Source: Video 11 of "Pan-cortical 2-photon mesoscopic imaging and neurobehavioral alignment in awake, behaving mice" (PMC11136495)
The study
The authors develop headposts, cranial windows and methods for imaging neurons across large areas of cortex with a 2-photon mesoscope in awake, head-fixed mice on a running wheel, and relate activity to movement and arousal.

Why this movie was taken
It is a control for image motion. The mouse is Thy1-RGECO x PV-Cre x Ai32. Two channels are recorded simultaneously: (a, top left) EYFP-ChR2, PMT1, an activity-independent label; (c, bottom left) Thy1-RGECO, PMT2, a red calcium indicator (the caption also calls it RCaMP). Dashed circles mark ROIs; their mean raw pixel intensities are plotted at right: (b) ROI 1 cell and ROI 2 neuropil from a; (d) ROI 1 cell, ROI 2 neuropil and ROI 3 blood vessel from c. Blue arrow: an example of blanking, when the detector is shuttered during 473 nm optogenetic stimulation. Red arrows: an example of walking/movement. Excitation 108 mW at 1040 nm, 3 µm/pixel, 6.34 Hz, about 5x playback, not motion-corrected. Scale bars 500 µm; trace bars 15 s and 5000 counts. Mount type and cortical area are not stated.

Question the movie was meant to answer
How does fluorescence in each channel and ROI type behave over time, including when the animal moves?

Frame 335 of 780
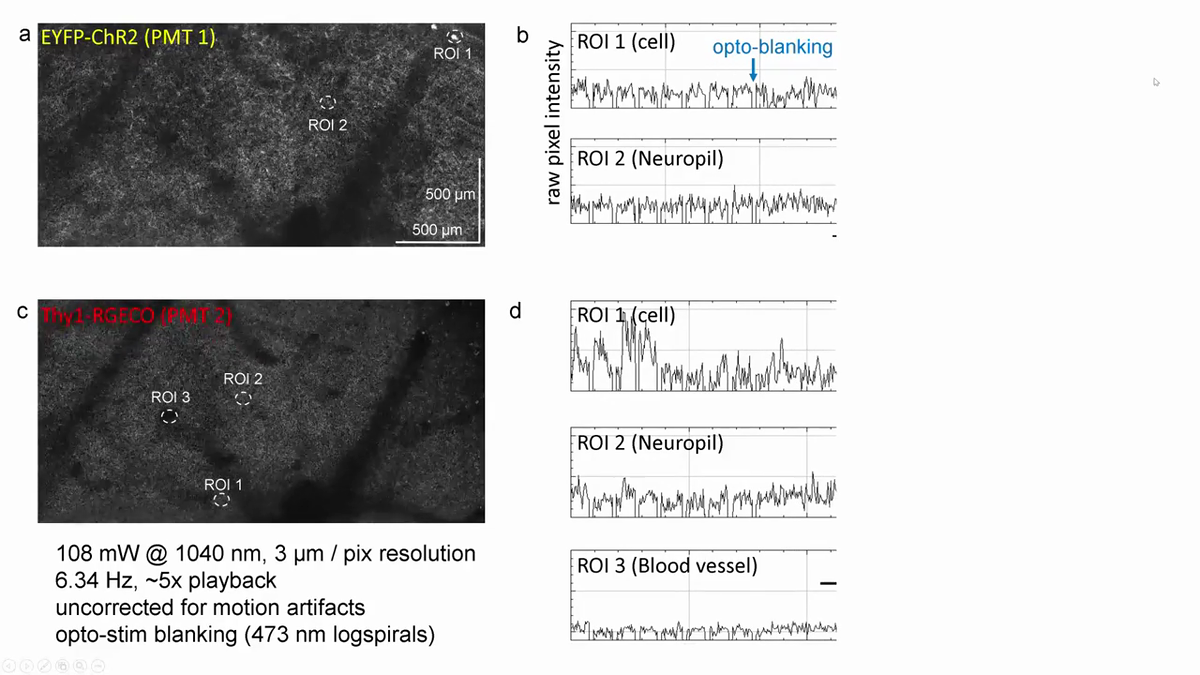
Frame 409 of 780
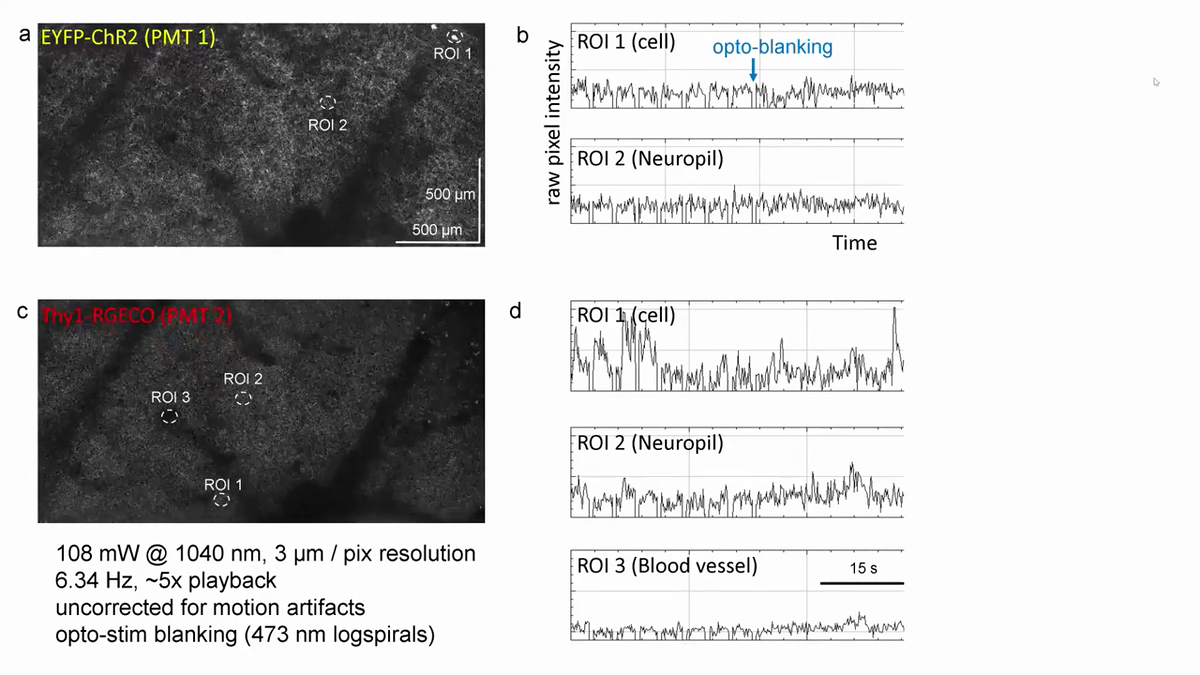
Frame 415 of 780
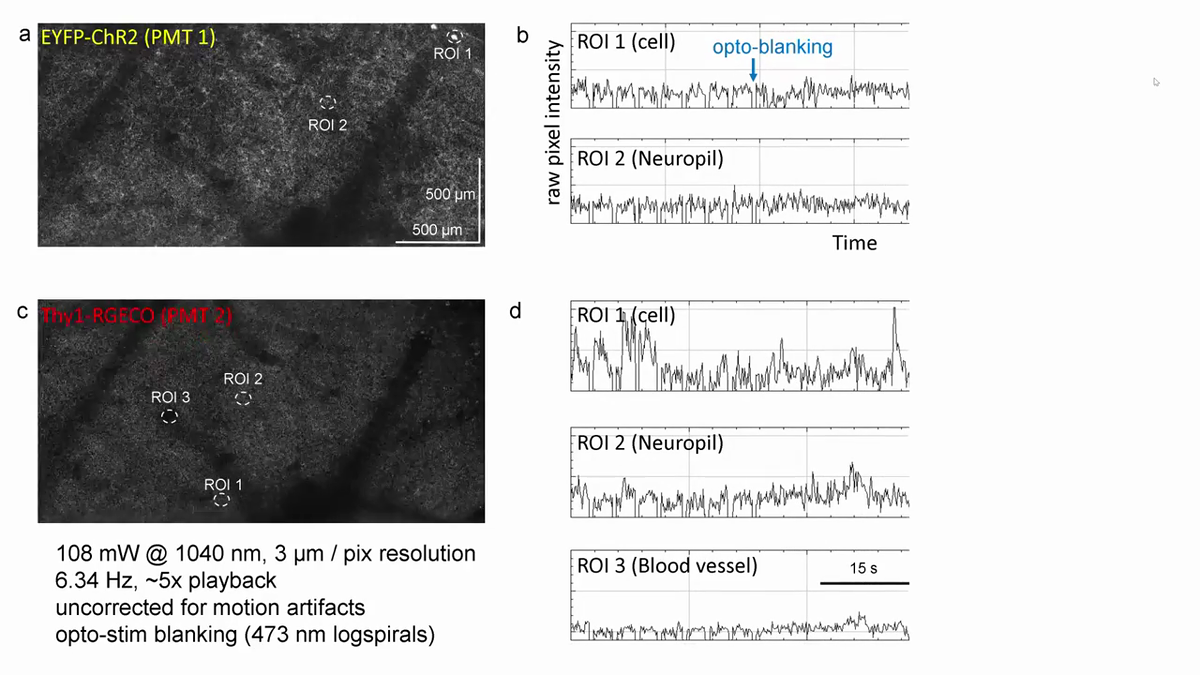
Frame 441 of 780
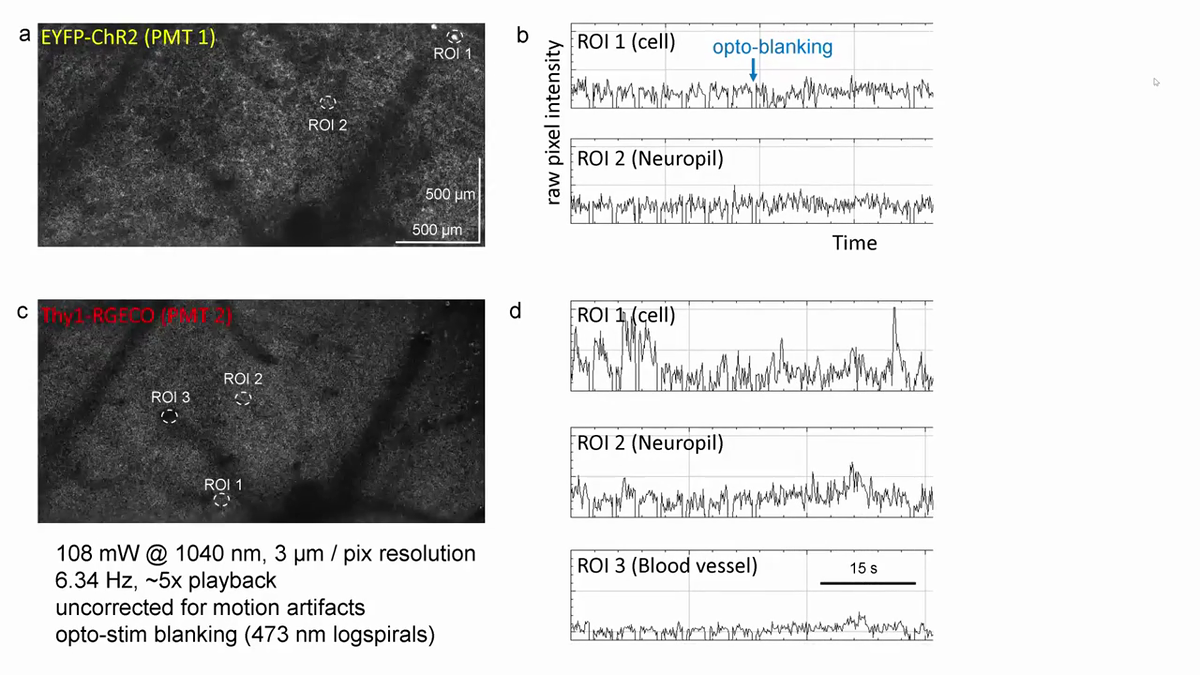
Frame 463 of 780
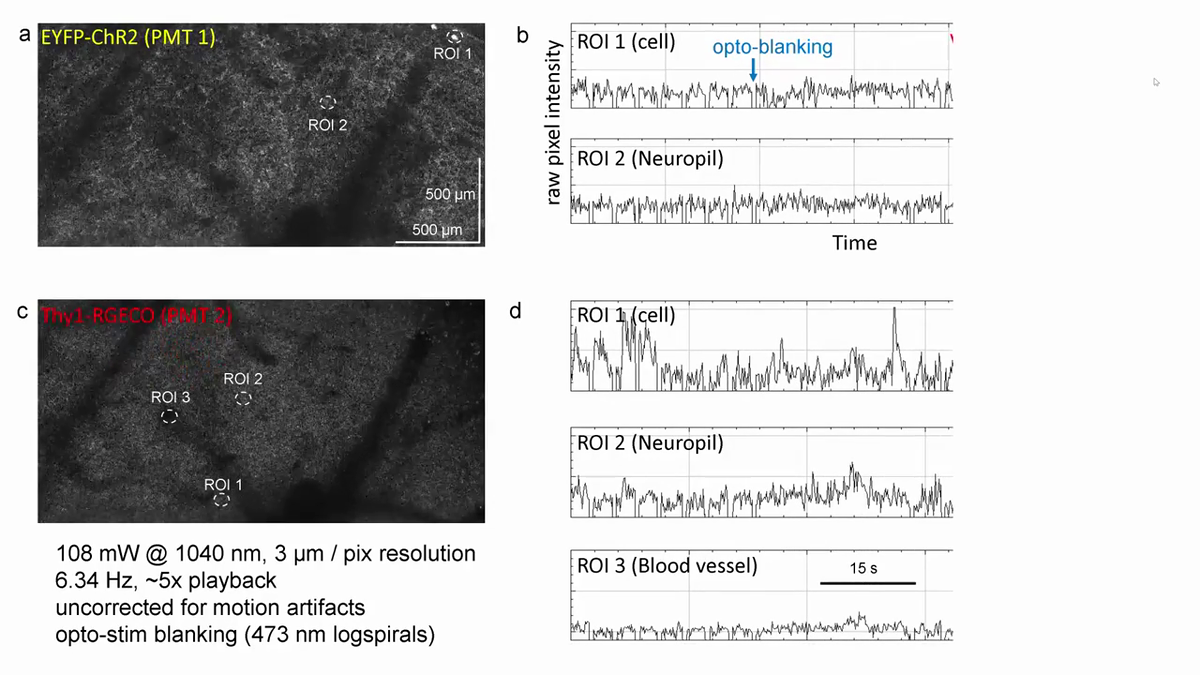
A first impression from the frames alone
The larger network rises fall in the two longest stimulation-free windows. Seen: after the marked blanking, about 25 s pass without a pulse. RGECO neuropil drifts up and then peaks, with a field-wide rise of roughly 10% and EYFP almost flat. After the last pulse (about frame 589) the field again starts low and drifts up, with short peaks of 10-15%. Inference: intermittent parvalbumin-cell stimulation may hold pyramidal population activity slightly down for many seconds, well beyond each half-second pulse, and the network recovers when left alone. The notes looked for suppression or rebound in the first seconds after a pulse, where this would be missed. Against it: a roughly 9% rise began near frame 441, soon after a pulse, and a 5% rise came between early pulses. Slow PMT2 recovery after shuttering, or spontaneous arousal waves, could look alike.

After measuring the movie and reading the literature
Cortex brightens in bursts, not by slow recovery
In one mouse the excitatory-cell calcium signal brightened across the imaged cortex in two of three long breaks between light pulses, but as late, brief waves and not as the slow recovery first proposed; what caused them cannot be tested here.

The movie shows a patch of mouse cortex with a red calcium indicator in excitatory cells and a calcium-independent yellow label. Blue light aimed at parvalbumin interneurons arrives in brief pulses while the detectors are shuttered. The first reader saw the red signal rise in the longest pulse-free stretches and proposed that repeated interneuron activation holds the network down for many seconds.

The cause cannot be tested here: there is no sham shuttering, opsin-negative mouse, randomised gap or behaviour trace, and only three long gaps in one animal.

The rises are real in two of those three gaps. In the 23.7 s gap the field reaches 10-15% above the median; after the last pulse it climbs from about -10 to +10% in 9 s; in the 7.5 s gap it does not rise. Yellow stays within about 2% in the two rise windows and image shift is at most 0.41 pixel. The pattern differs between events, which argues against motion, display scaling and detector recovery.

The main rise is not a recovery. For 12 s the field hovers between -2 and +3%, a burst centred at 15.5 s follows, and baseline returns before the next pulse. A burst model explains 60% of the variance, a saturating recovery at most 10%. Signal does relate to time since the last pulse over the recording, but not once the two noticed windows are left out. Small fast events are as common soon after pulses as later (14 in 44 s, 13 in 30 s), and 14 pulses show no reliable dip.

Without optogenetics, three of three two-photon movies opened show field or inset rises of 5-26%, and the paper aligns population events with whisking and walking. I therefore infer spontaneous waves. I do not claim arousal drove them: the one marked walk begins the gap with no field rise.

Two results go against me. The last window rises almost steadily. And frames above 12%, found in 3 of 15 gaps, all come at least 4.0 s after a pulse, more clustered than shifted data (p=0.007), although the threshold was post hoc, three independent episodes would give p=0.06, and a 10% event came 1.2 s after a pulse. Suppression of the largest waves thus stays possible, at about one in ten.

The paper plots the traces without discussing these rises. The nearest manipulation paper opened reports rebound over hundreds of milliseconds. I score it low.

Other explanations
1) Suppression lasting many seconds after intermittent PV stimulation: about 0.15 in any form (slow drift about 0.05; suppression of large waves about 0.10). For: the 4.7% difference, the clustering of >12% frames, the final window. Against: recovery fit R2 at most 0.10, baseline regained without a pulse, 7.5 s gap null, association gone without the two windows, density p=0.15-0.17, equal fast-event rates.
2) Brief post-pulse dip: not shown. Post minus pre -1.6 +/- 3.9% over 14 pulses, p=0.15; EYFP also p=0.15.
3) Slow PMT2 recovery after shuttering: about 0.03. Against: 12-15 s delay, return to baseline, event-specific patterns. It could add to the early final window; no sham.
4) Motion, focus or haemodynamics: about 0.03. Against: EYFP flat, shift at most 0.41 px. Against me: EYFP does vary, about 3% low around the marked walk and about 1.4% low after the big burst, and printed RGECO and EYFP neuropil traces correlate 0.63 overall. That falls to 0.21 in clean gap stretches, 0.12 in the long gap, so most of it comes from blanking edges and printed labels.
5) Aberrant synchronous events of an indicator line: about 0.05, for the brief peaks only; no electrical record.

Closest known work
Nearest opened for the waves: PMC11136495 (source; same lab and microscope), population rises with walking/whisking without stimulation; differs in GCaMP6s and recorded behaviour. Left as new: nothing established; only the untested clustering of the largest waves at least 4 s after pulses.
Nearest opened for the manipulation: PMC6892606 (passages), photoinhibition through GABAergic cells in awake mice, followed by rebound decaying over hundreds of milliseconds. Same kind of manipulation, but spikes; it gives no precedent for 12-15 s.
PMC12369306 (passages): post-PV rebound in anaesthetised V1, 0.5 s window.
PMC5519560 (passages): coherent stimulus-independent neuropil fluctuations over at least 200 um.
PMC9950142 (passages): neuropil tracks LFP, under anaesthesia.
PMC5604087 (passages): brief synchronous aberrant events in some GCaMP6 lines.
PMC10238096, PMC8853659 (search abstracts only): arousal signals/coupling in cortex.

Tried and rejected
Frozen, faded and blanked frames removed. Time-since-pulse and density tests with circular-shift and reversed nulls: positive overall, lost without the two chosen windows. Pulse-triggered before/after: no significant dip or rebound. Recovery against transient fits. Fast-event rate: no difference. Large-wave clustering: positive but post hoc. Brightness regression looked gain-like, but bright outliers may include printed labels, so tiles were used instead. RGECO-EYFP trace correlation of 0.63-0.65 rechecked in clean stretches: 0.21. Whether RGECO ROI 1 (cell) joins the burst is unclear: 16.4, 23.9, 24.1 px before, during, after. The first gap analysis failed on a formatting error and was rerun.

